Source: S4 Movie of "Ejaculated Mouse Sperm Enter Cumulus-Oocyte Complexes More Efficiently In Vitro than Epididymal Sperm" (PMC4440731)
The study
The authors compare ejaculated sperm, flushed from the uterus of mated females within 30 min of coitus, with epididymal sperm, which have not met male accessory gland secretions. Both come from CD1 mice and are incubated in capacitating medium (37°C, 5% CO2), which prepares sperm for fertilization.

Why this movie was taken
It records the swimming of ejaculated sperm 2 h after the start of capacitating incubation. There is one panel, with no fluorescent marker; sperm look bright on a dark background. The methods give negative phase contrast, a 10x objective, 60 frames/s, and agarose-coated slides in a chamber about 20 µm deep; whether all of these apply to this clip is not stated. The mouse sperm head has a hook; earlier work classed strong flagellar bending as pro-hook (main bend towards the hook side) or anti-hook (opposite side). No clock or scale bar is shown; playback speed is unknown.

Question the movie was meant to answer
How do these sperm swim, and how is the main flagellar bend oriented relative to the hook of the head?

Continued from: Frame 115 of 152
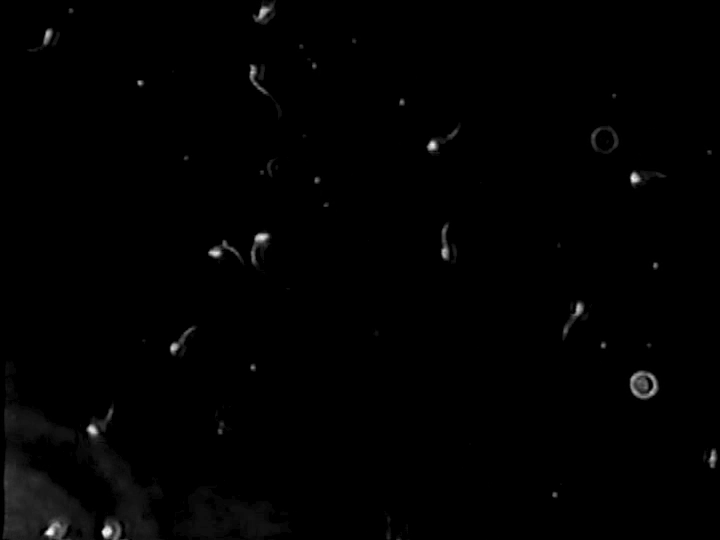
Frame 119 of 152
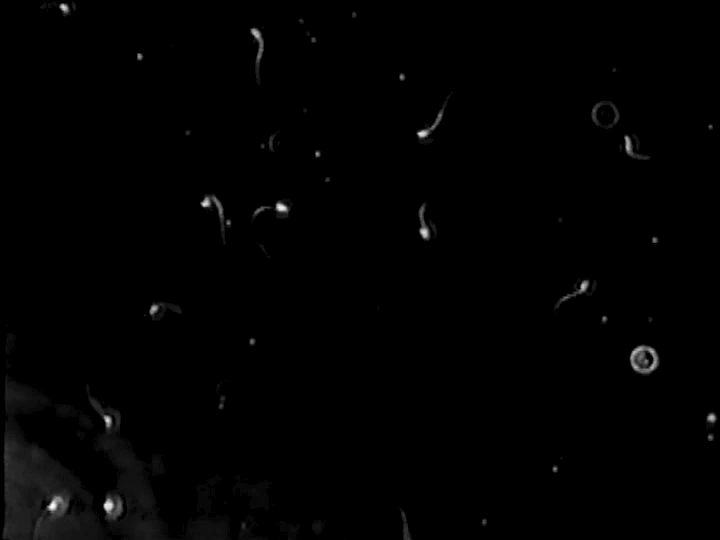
The central pair both keep a short rhythm of about four frames. Both tails trail the same way mid-interval, then the heads swing outward again into much the poses they started from. The opposite head directions at frame 115 were therefore largely a beat phase, not opposite headings; distinct tails and a widening gap still favour separate cells. In the right-hand one, a sharp bend sits just behind the head while a faint distal piece lags below it, as expected if dynein activity starts a new bend before the last has run out.

The right-of-centre sperm returns to its head-down pose, again after four frames, gaining one to two head lengths beyond drift. The one above the large round body folds and reopens with little progress, showing again that deep bending need not yield thrust.

The tethered sperm passes out of view at the top, but it moves exactly with the stationary particles, so the field carried it out and nothing shows that it detached. The free cell below it advances slightly, so it is not fixed. Hooks remain unresolved.

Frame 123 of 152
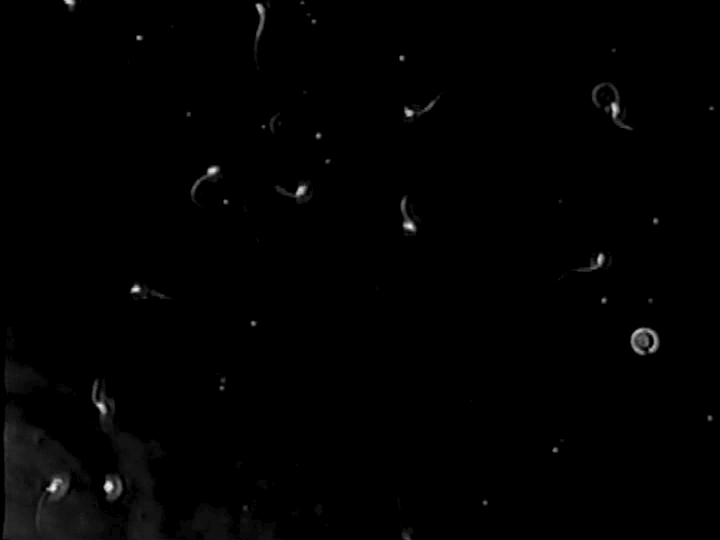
The free sperm are running one alternating beat in about four frames, and most turn it into one to two head lengths of travel beyond drift. The right-of-centre sperm is clearest: its head goes from down to swung far aside, then back down, the third such pose four frames apart. The sperm above the large round body straightens, bends the opposite way and recovers its pose too, now gaining more than a head length, so its earlier lack of progress was temporary. Dynein activity probably switches sides at each base at a fairly stable rate.

The central pair beats out of step: the left sperm ends with its head on the opposite side of its tail while the right one nearly repeats its pose, and their gap widens, so they probably beat independently.

The sperm beside the empty ring moves over a head length and now overlaps it, so it was not held fast. Deep bends still occur on both sides, but unresolved hooks leave pro- and anti-hook unassigned.

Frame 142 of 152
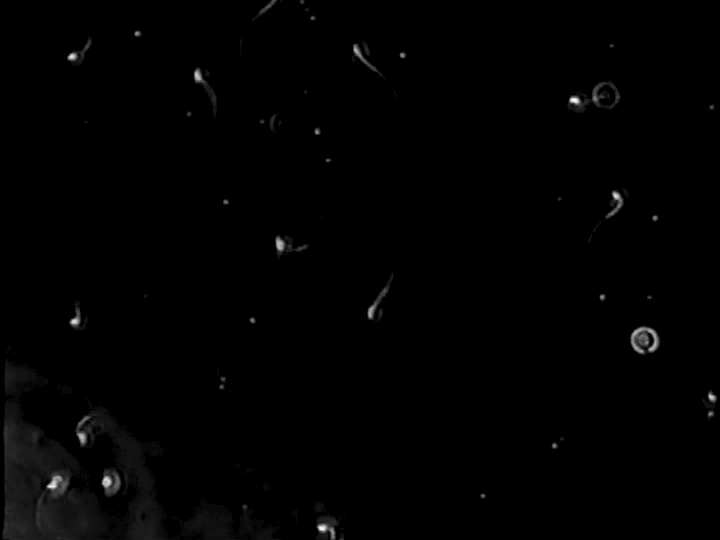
The central pair separates for good, confirming two independently beating cells. The left one swims toward the top edge, while the right one turns clockwise through nearly half a circle. Its tail trails first to one side, then behind, then to the opposite side, over several beats rather than in one sharp flip. It is repeating the tight circle on which it has kept swimming, so the imbalance between its opposing strokes persists rather than coming and going. In other mouse sperm, circling goes with an asymmetric beat that is not averaged out by rolling (PMC4354980).

The left cell and the right-of-centre sperm each gain about six head lengths while their heads swing to both sides. With an 8 µm head, that is about 80 µm/s at 30 frames/s or 160 µm/s at 60, so deep alternating bends still sustain swimming at 2 h.

The sperm at the empty ring crosses it and emerges beyond while the ring stays put, so it was neither trapped nor firmly attached. The cell near the stuck head keeps beating but gains only two to three head lengths. Sampling is too coarse here to test the four-frame beat, and unresolved hooks leave bend orientation unassigned.

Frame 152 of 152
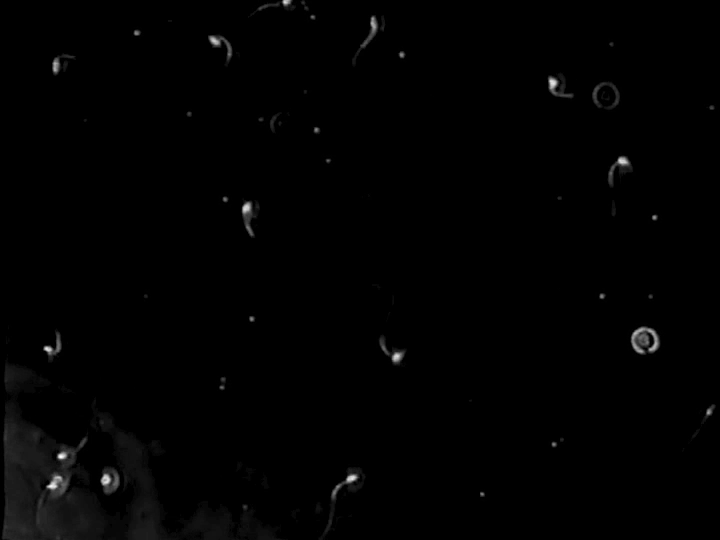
The free sperm end the clip still cycling through deep bends on both sides of the axis, most of them swimming on. The cell above the stuck head shows the rhythm well: its head goes from one side of the tail to the other and recovers its J-shaped pose five frames later, while the cell gains about two head lengths. The upper-left sperm also repeats its hooked pose after five frames. With the earlier four-frame cells, this is roughly 6 to 8 Hz at 30 frames/s, or twice that at 60. Dynein activity is probably alternating regularly without locking either bend.

The central sperm turns about a right angle in about three beats, still on its clockwise circle, so a lasting asymmetry is likelier than a brief one. The ring-crossing sperm draws its tail clear, confirming it was free. A beating sperm now reaches the stuck head, without time to show whether it attaches.

At 2 h, then, these sperm combine deep alternating bends with progress, some along loops that keep one turning direction and some on straighter paths. Because the hooks never resolve, I cannot say whether pro- or anti-hook bending dominates.

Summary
Mouse sperm swim by sending bends down a flagellum driven by dynein, which is regulated by calcium and cAMP. None of these was measured here, so links to them are inferred. Across frames 1–15 the arcs proved to be active beat phases, and the head swung opposite the tail. Frames 51–67 showed new basal bends forming before older ones had run out. Tracked cells repeated their beat every 3.3 to 4.9 frames. That is about 6–9 Hz if the clip plays at 30 frames/s, as a companion clip with a clock does, or 12–18 Hz at 60; aliasing remains possible. With drift removed, several cells swam long curves: one circled clockwise about four times, another went counterclockwise through about one and three-quarter turns, and a third made one clockwise loop before straightening. Opposing strokes were therefore not fully balanced in these cells. One sperm with a still tail arc and one tethered at a clump moved only with the field, and sperm that met near the top mostly just crossed.

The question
Partly. The swimming is clear: deep bends reach both sides of the axis, heads swing widely, and most free cells make progress, either round loops (frames 1–152) or along straighter zigzags. In four of five tracked cells, strong bends fell on each side in roughly 33–48% of readable frames, so alternation is real. Deep bends with persistent circling resemble hyperactivation. The orientation is not answered. No frame resolves the hook reliably, and rolling would flip its apparent side, so I cannot call the main bend pro-hook or anti-hook. Circling suggests one bend is functionally stronger, but cells circled in both directions, and turning direction alone does not give the hook side. In other mouse sperm, the side of the head facing the observer set the circling direction (PMC4354980). This clip itself has no epididymal sperm for comparison.

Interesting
1. Circling direction mostly persisted within a cell, yet the left-of-centre sperm went clockwise to about frame 39 and counterclockwise after. In other mouse sperm an infrequent roll reverses circling (PMC4354980); a switch of the dominant bend could do the same. The reversal is fairly certain, its cause is not. High-magnification imaging of hook and head face during such reversals would test it.

2. One sperm near the top stayed fixed relative to the field for the whole time it was visible (frames 67–118), its tail reaching a bright clump; the moving field then carried it out of view. It may be held by its tail or simply immotile; confidence is low. Following such cells for longer, with and without washing, would test it.

3. Each flagellum seems to set its own rate. The tightest circler repeated about every 3.3 frames, others every 4 to 5, and the central pair drifted out of step and separated (frames 119–142). Confidence is moderate, limited by sampling. Recording at 200 frames/s or more, and comparing rate with path curvature, would test whether fast beating and tight circling go together.

